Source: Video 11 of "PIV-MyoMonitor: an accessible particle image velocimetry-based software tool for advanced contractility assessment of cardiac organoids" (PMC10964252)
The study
The authors write software that measures contraction from ordinary videos of beating heart cells, by tracking how image patterns shift between consecutive frames. They try it on human induced pluripotent stem cell-derived cardiomyocytes grown as single patterned cells, flat monolayers, engineered heart tissues and organoids.

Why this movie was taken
It is the input video for the monolayer model. Cardiomyocytes made by small-molecule Wnt modulation were kept in maintenance medium until day 30, then filmed. No drug treatment is described. It is a single-panel greyscale transmitted-light view (it looks like phase contrast), with no fluorescent marker and no velocity overlay. Scale bar 200 µm. Frame rate and duration are not stated for this video, no clock is visible in the frames shown, and which of the two iPSC lines was used is not stated.

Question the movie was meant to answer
What contractile motion occurs in the monolayer, where in the field, and how is it timed from cell to cell?

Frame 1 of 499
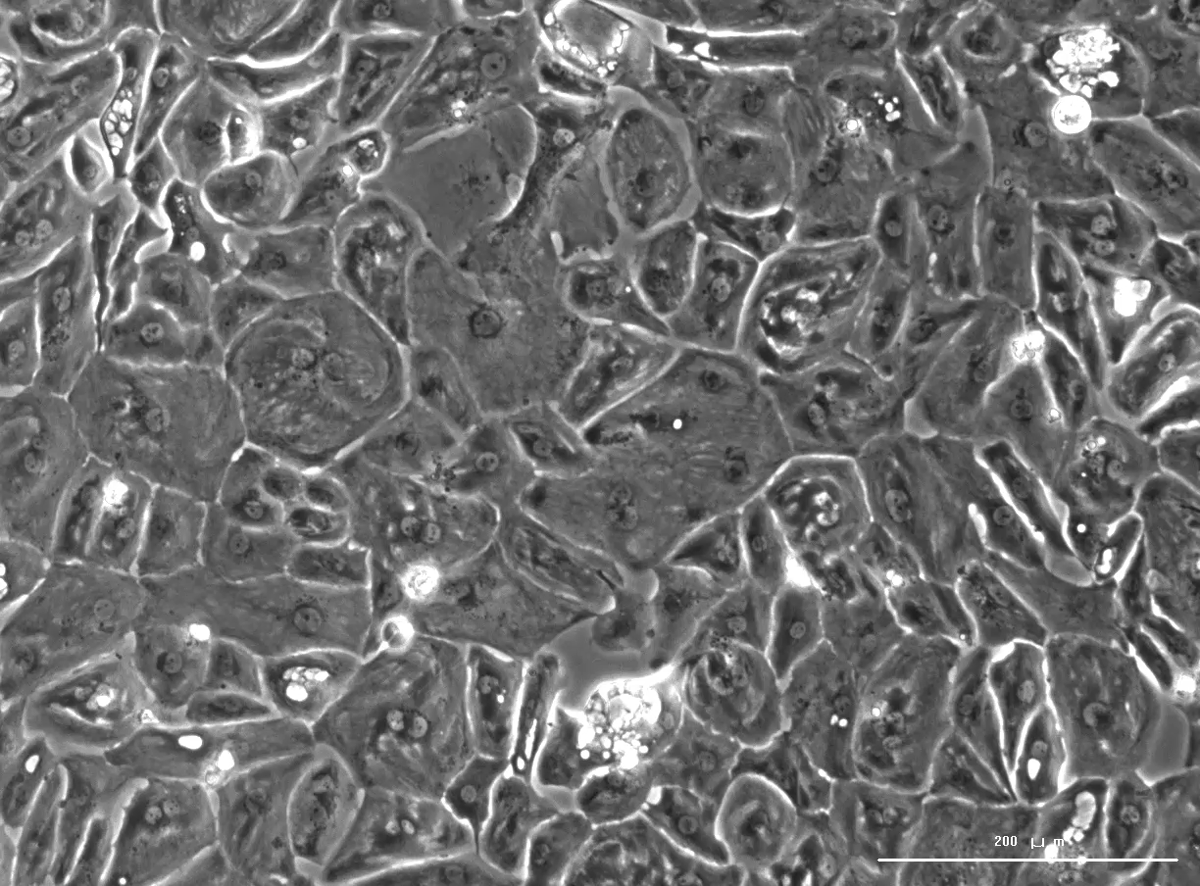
This is a nearly confluent sheet of iPSC-derived cardiomyocytes, pressed together as polygons whose borders show as phase halos. Many have one round nucleus, and some have two or more. Fine linear texture crosses the cytoplasm of several large, flat cells, including the broad central one, and is probably bundles of myofibrils. It runs in different directions from cell to cell, so neighbours may pull along different axes, unlike the aligned rod-shaped cells of adult heart muscle.

In such cultures, cells that depolarise spontaneously pace the others through gap junctions. Each action potential admits calcium through L-type channels, which triggers further release from the sarcoplasmic reticulum. Calcium binding to troponin lets myosin pull on actin, and calcium removal by SERCA and sodium-calcium exchange allows relaxation. Adhesion to neighbours and substrate resists shortening, so a beat should appear as small tugs of cytoplasm and borders rather than whole-cell shrinkage.

The movie asks where those tugs occur and whether they share one rhythm. The sheet is largely intact, but cell-free gaps and vacuolated or rounded, probably dying, cells interrupt it and could weaken local coupling. One frame cannot show whether the cells are resting or contracting, or which flat cells are non-myocytes.

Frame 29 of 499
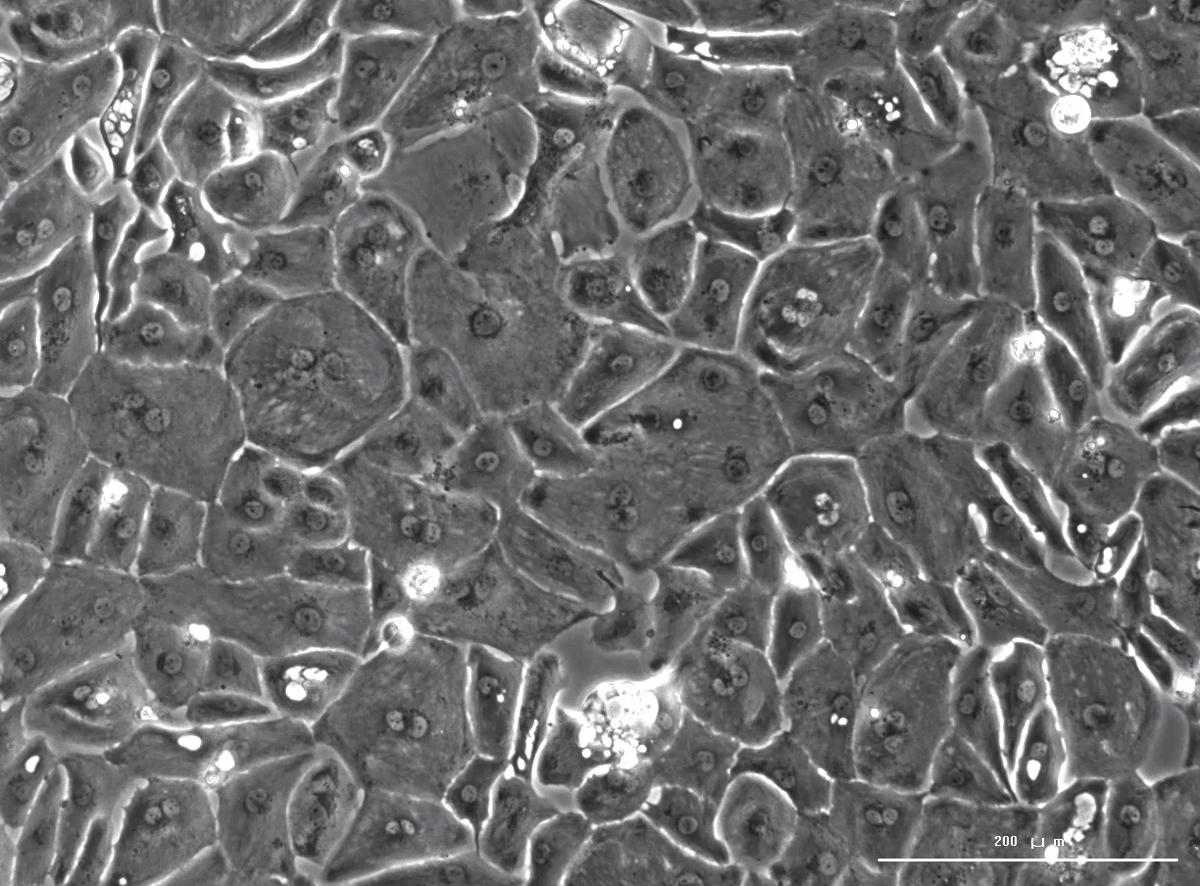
The cardiomyocytes are relaxing from a beat already under way when the movie began. At frame 1 the cytoplasm of many cells, notably the rounded ones beside the broad central cell, is bunched into coarse bright and dark folds. Most of this smooths out by frame 6, fades a little more by about frame 10, and the spread cells then stay quiet to frame 29. Borders and some flat cells keep their contrast, which argues against a focus shift. So frame 1 caught contraction, and some of its mottled texture was shortened cytoplasm rather than vacuolation.

Shortening probably heaps organelles and myofibrils, changing local optical thickness, while anchored edges hold the outlines nearly fixed. As SERCA and sodium-calcium exchange clear calcium, cross-bridges detach and elastic recoil spreads the cytoplasm again. Cells across the field relax within the same few frames, consistent with electrical coupling. The broad central cell changes little.

The refractile, vesicle-filled bodies do not share this rest. One at the upper edge jerks by about a micrometre at 18 to 21, and the one beside the gap begins a similar jerk at 28, while the spread cells around them hold still. They are probably rounded-up, poorly coupled cardiomyocytes, still able to contract, rather than inert debris.

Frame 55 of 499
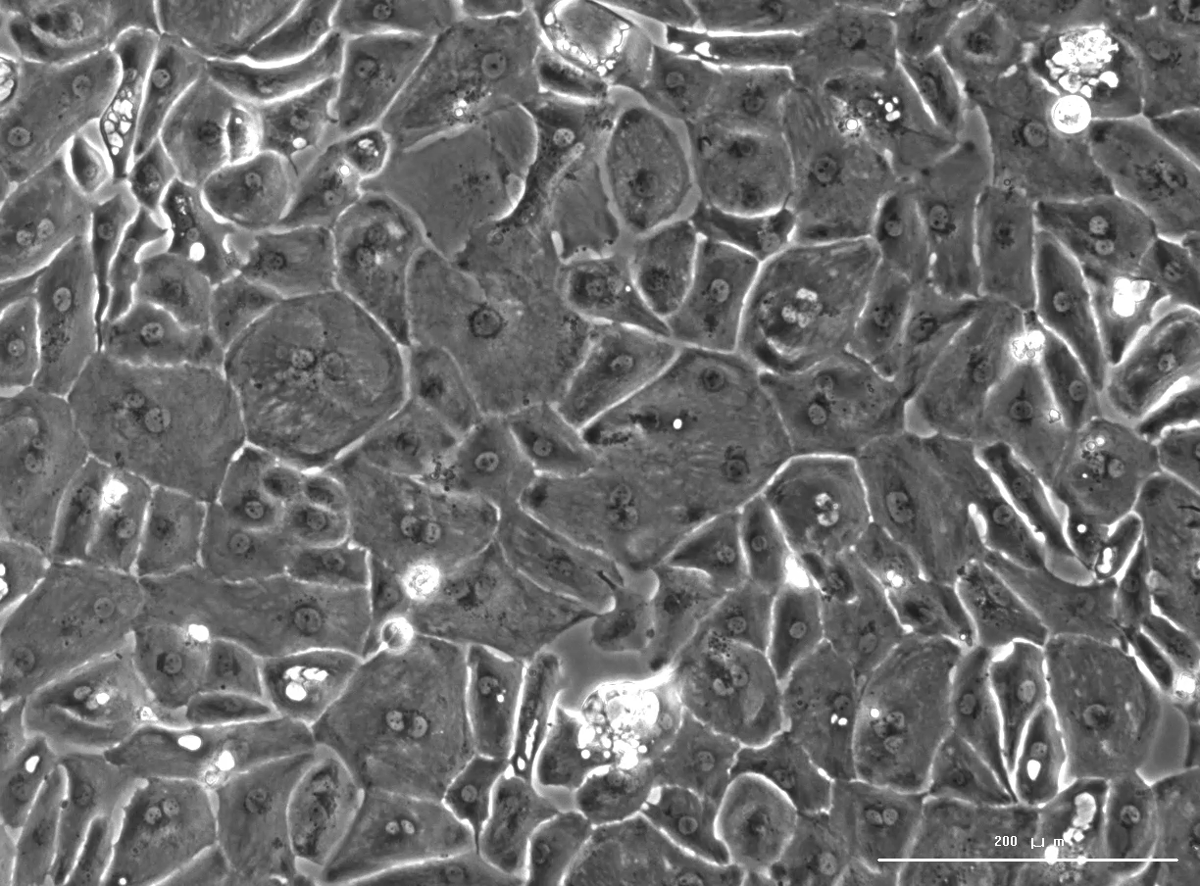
The monolayer has fired its first complete beat: resting at frame 29, folding across the field from about 32, and largely relaxed by 42 apart from a fading tail. The spread cells then remain quiet to frame 55. Shortening is not a single snap. The large polygonal cell left of centre reaches its peak by about 33, while the rounded, multinucleate cell right of centre keeps deepening its folds to about 35 to 37. Many frames repeat in pairs, so such times are good to about two frames.

Relaxation has two parts. The multinucleate cell holds near its peak through 38 and loses most of its folds by 41, about as fast as it gained them; a weaker tail then fades over several more frames. The steep part fits cross-bridges letting go together as calcium falls, and the tail fits the last calcium removal by SERCA and sodium-calcium exchange with elastic recoil. By 38 the polygonal cell has already smoothed, probably reflecting differences in calcium clearance or mechanical load. The broad central cell again barely deforms.

Distant cells contracting together strengthens the case for gap-junction coupling. In other iPSC-cardiomyocyte sheets, excitation travels at about 10 centimetres per second [PMC7844414] and would cross this roughly 0.8 mm field in about ten milliseconds, so these samples probably cannot locate the pacemaker.

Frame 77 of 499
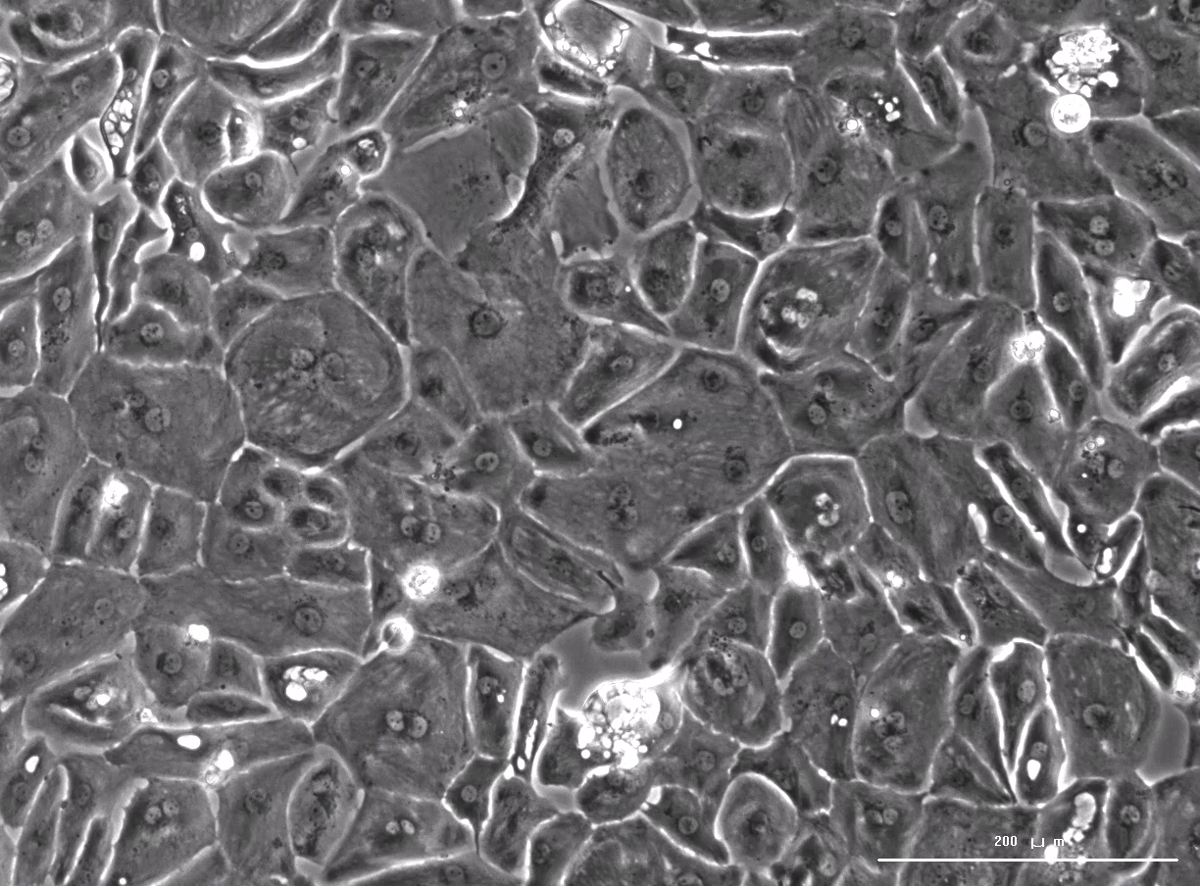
The monolayer has fired a second complete beat. The spread cardiomyocytes are at rest through frame 66 and contracted across the field by 70. By 77 most have let go, but the cell bordering the gap is still well over half folded and the rounded cell below the multinucleate one is about 40 percent folded. Successive onsets are about 35 frames apart, and the contraction at frame 1 fits the same spacing, so the sheet probably follows one regular pacemaker.

Cells start together at this sampling but finish differently. The multinucleate cell right of centre and the rounded cell below it bunch further from 70 to 73, while the granular cell nearer the right edge and the large polygonal cell left of centre are smoothing. The polygonal cell also relaxed sooner than the multinucleate cell last beat, so this difference probably belongs to the cells, through calcium clearance, myofibril content or load. Shared firing with unequal relaxation suggests that gap junctions synchronise excitation while each cell sets its own mechanical time course. The broad central cell remains nearly still.

Before this beat the refractile body beside the gap jerks alone at 57 to 60, and the one at the upper edge at 61 to 64. Neither jerk spreads to the neighbours, so these bodies seem too weakly coupled to drive the sheet.

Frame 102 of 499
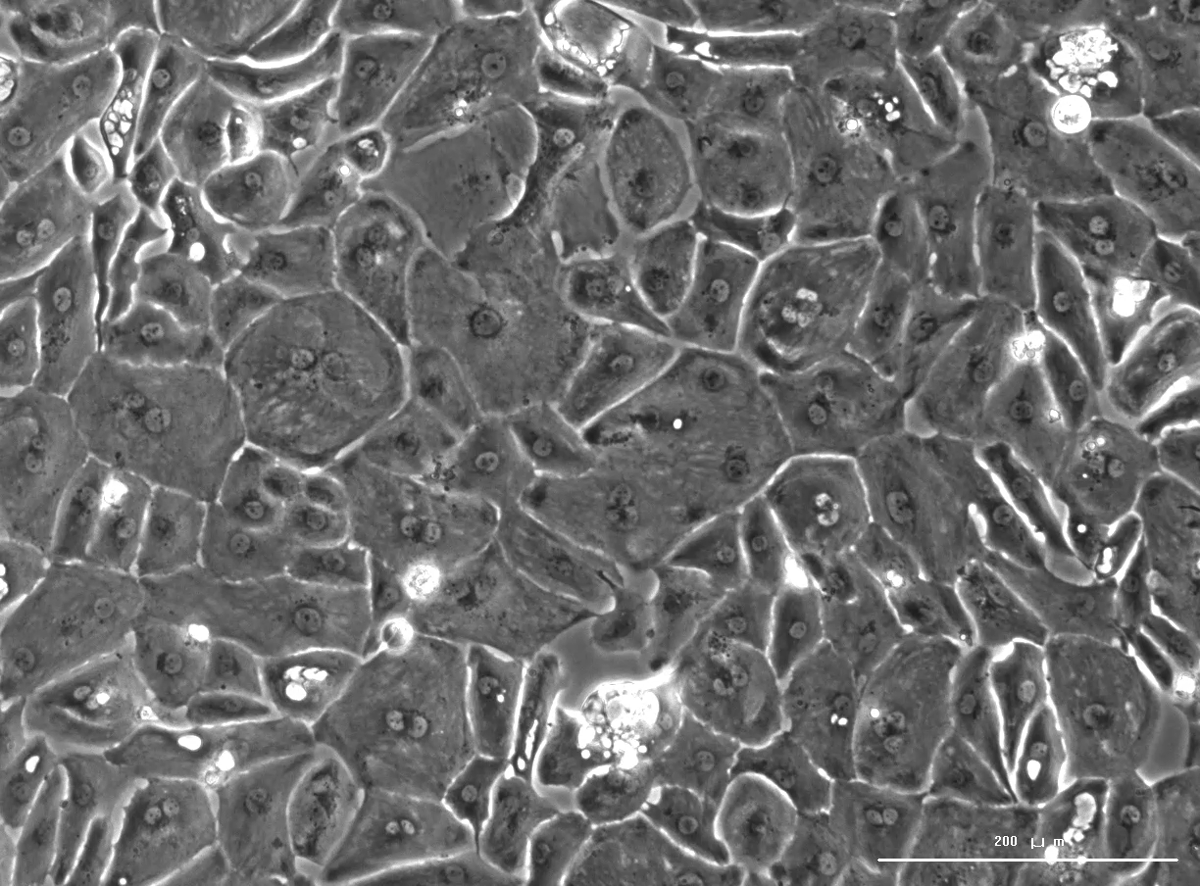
The cardiomyocytes finish relaxing from the second beat, then the spread cells stay in mechanical rest. The cell bordering the gap, still strongly folded at 77, lets go by about frame 80, and faint texture elsewhere fades by about 81 to 85. Cytoplasm and borders then hold nearly still to 102. The short tail probably reflects the last calcium clearance and elastic recoil.

Rest is not universal. The refractile body beside the gap twitches alone at 83 to 86, and two others, at the upper and left edges, at about 95 to 101. Each moves by roughly half to one micrometre and recoils within a few frames. Such a twitch has followed both complete beats, which suggests delayed spontaneous calcium release from an overloaded sarcoplasmic reticulum, though independent pacing of a partly isolated cell is also possible. In drug-treated rat trabeculae, extra contractions likewise fall at characteristic delays after each driven beat, as release channels recover [PMC6062622].

No spread cell follows these twitches. The sheet therefore probably loads them electrically, and their junctions may be poor. Quiet mechanics need not mean quiet membranes: in other iPSC-cardiomyocytes, funny current and weak IK1 allow slow diastolic depolarisation. At the earlier spacing, the next beat should begin between frames 99 and 111.

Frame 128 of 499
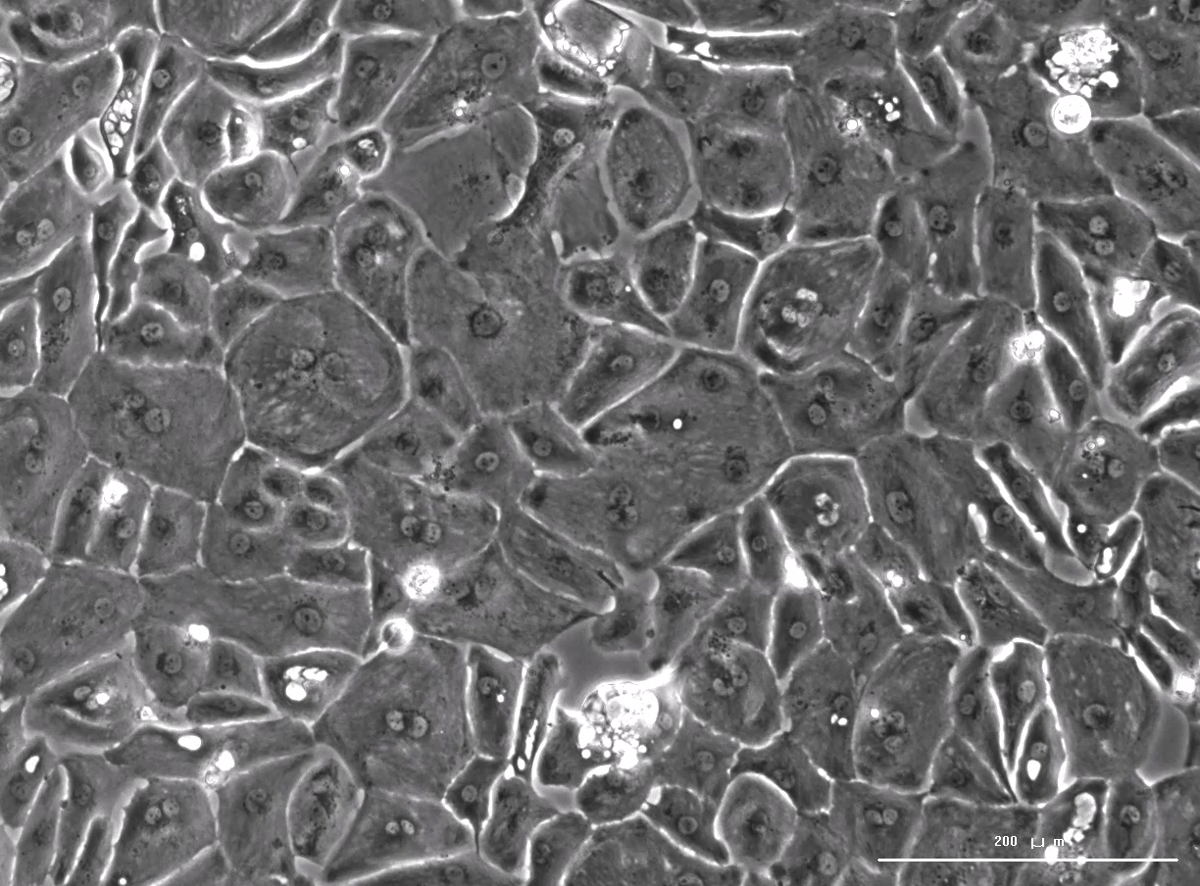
The monolayer fires a third complete beat, on schedule. The spread cardiomyocytes are at rest at frame 102, contracting across the field by 106, and mostly relaxed by 115, except that the cell bordering the gap is still more than half folded and lets go by about 116. They are quiet to 128. The two measured onset-to-onset intervals, about 35 and 38 frames, strengthen the case for one steady pacemaker; the next onset should come near frames 139 to 143.

Cells also repeat their own time courses. The granular cell near the right edge is strongly bunched by 106, while the multinucleate cell right of centre and the rounded cell below it bunch harder at 111. The large polygonal cell on the left is also early. Early and late cells are thus intermixed rather than graded across the sheet, which argues against a slow excitation wave and favours cell-specific calcium handling, myofibril maturity or load.

Resting texture returns almost exactly by 128, so deformation is elastic. The refractile body beside the gap twitches alone at 123 to 126, about 18 frames after the beat began, close to its delay after the second beat; no spread cell joins it. The broad central cell still barely deforms.

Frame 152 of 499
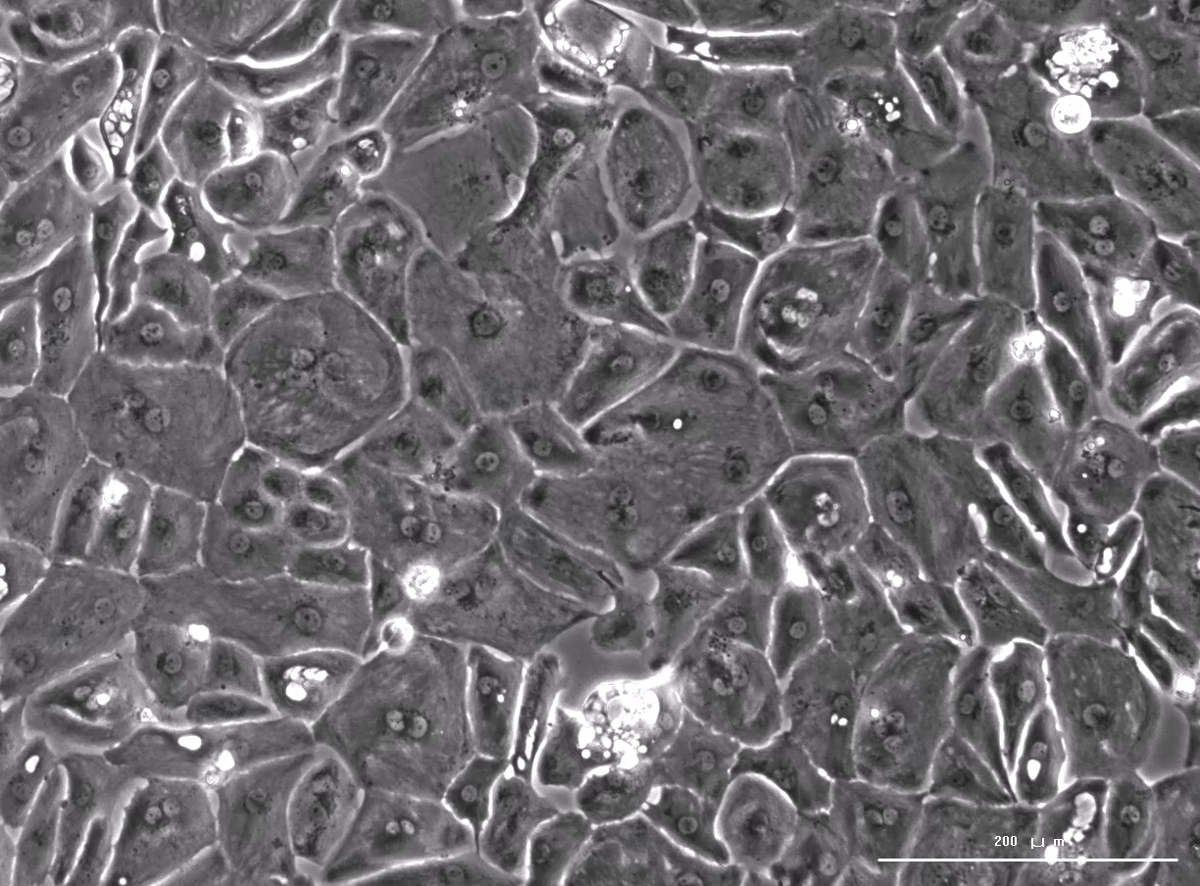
The monolayer fires a fourth complete beat inside the predicted window. The spread cardiomyocytes rest through frame 140, are contracted across the field by 144, and are nearly back to resting texture by 152. Three onset-to-onset intervals now average about 36 frames, so pacing is steady at this sampling. Roughly the last two thirds of each cycle is mechanically quiet in these cells, leaving ample time for calcium clearance and recoil before the next action potential. The refractile bodies at the left and upper edges break that quiet, twitching alone at about 131 and 135 to 138.

The cell-specific order of relaxation also repeats. The large polygonal cell on the left and the granular cell near the right edge are already smoothing by 148, while the multinucleate cell right of centre and the rounded cell below it stay strongly bunched. This further supports stable differences in calcium handling, contractile machinery or load.

The broad central cell again barely deforms, yet its neighbours on opposite sides contract together. Excitation therefore either bypasses it or passes through its gap junctions; its mechanical stillness cannot distinguish these.

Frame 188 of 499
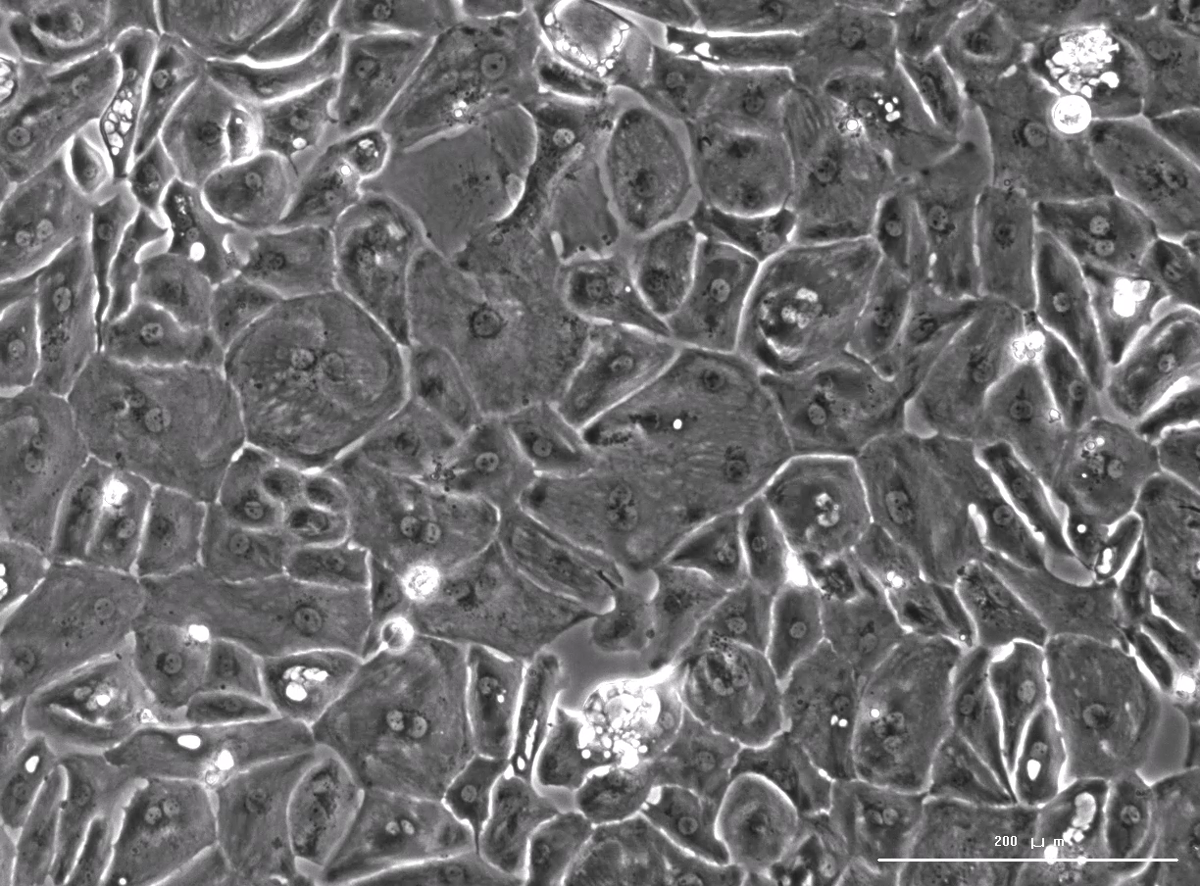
The monolayer fires a fifth beat on schedule. The spread cardiomyocytes rest through frame 176, are contracted across the field by 182, and by 188 most have let go. The cell bordering the gap is still strongly folded, and the multinucleate cell right of centre and the rounded cell below it keep a third to a half of their folds. Four onset-to-onset intervals average about 36 to 37 frames, so a single dominant rhythm still fits the sheet.

During the pause the refractile body beside the gap twitches alone at 161 to 164 and the one at the upper edge at 170 to 173. The first again comes about 20 frames after a beat and the second about 29. Repeated fixed delays favour an aftercontraction set off by each beat over a free-running local pacemaker.

Deformation is uneven even between close neighbours. At 182 the multinucleate cell, the rounded cell below it and the granular cell near the right edge fold strongly, while the flat, fan-shaped cell between them gains only faint streaks, roughly a third as strong. Because those streaks come with the beat, it is probably a myocyte spread and anchored so firmly that it shortens little. Contrast changes report movement, not force.

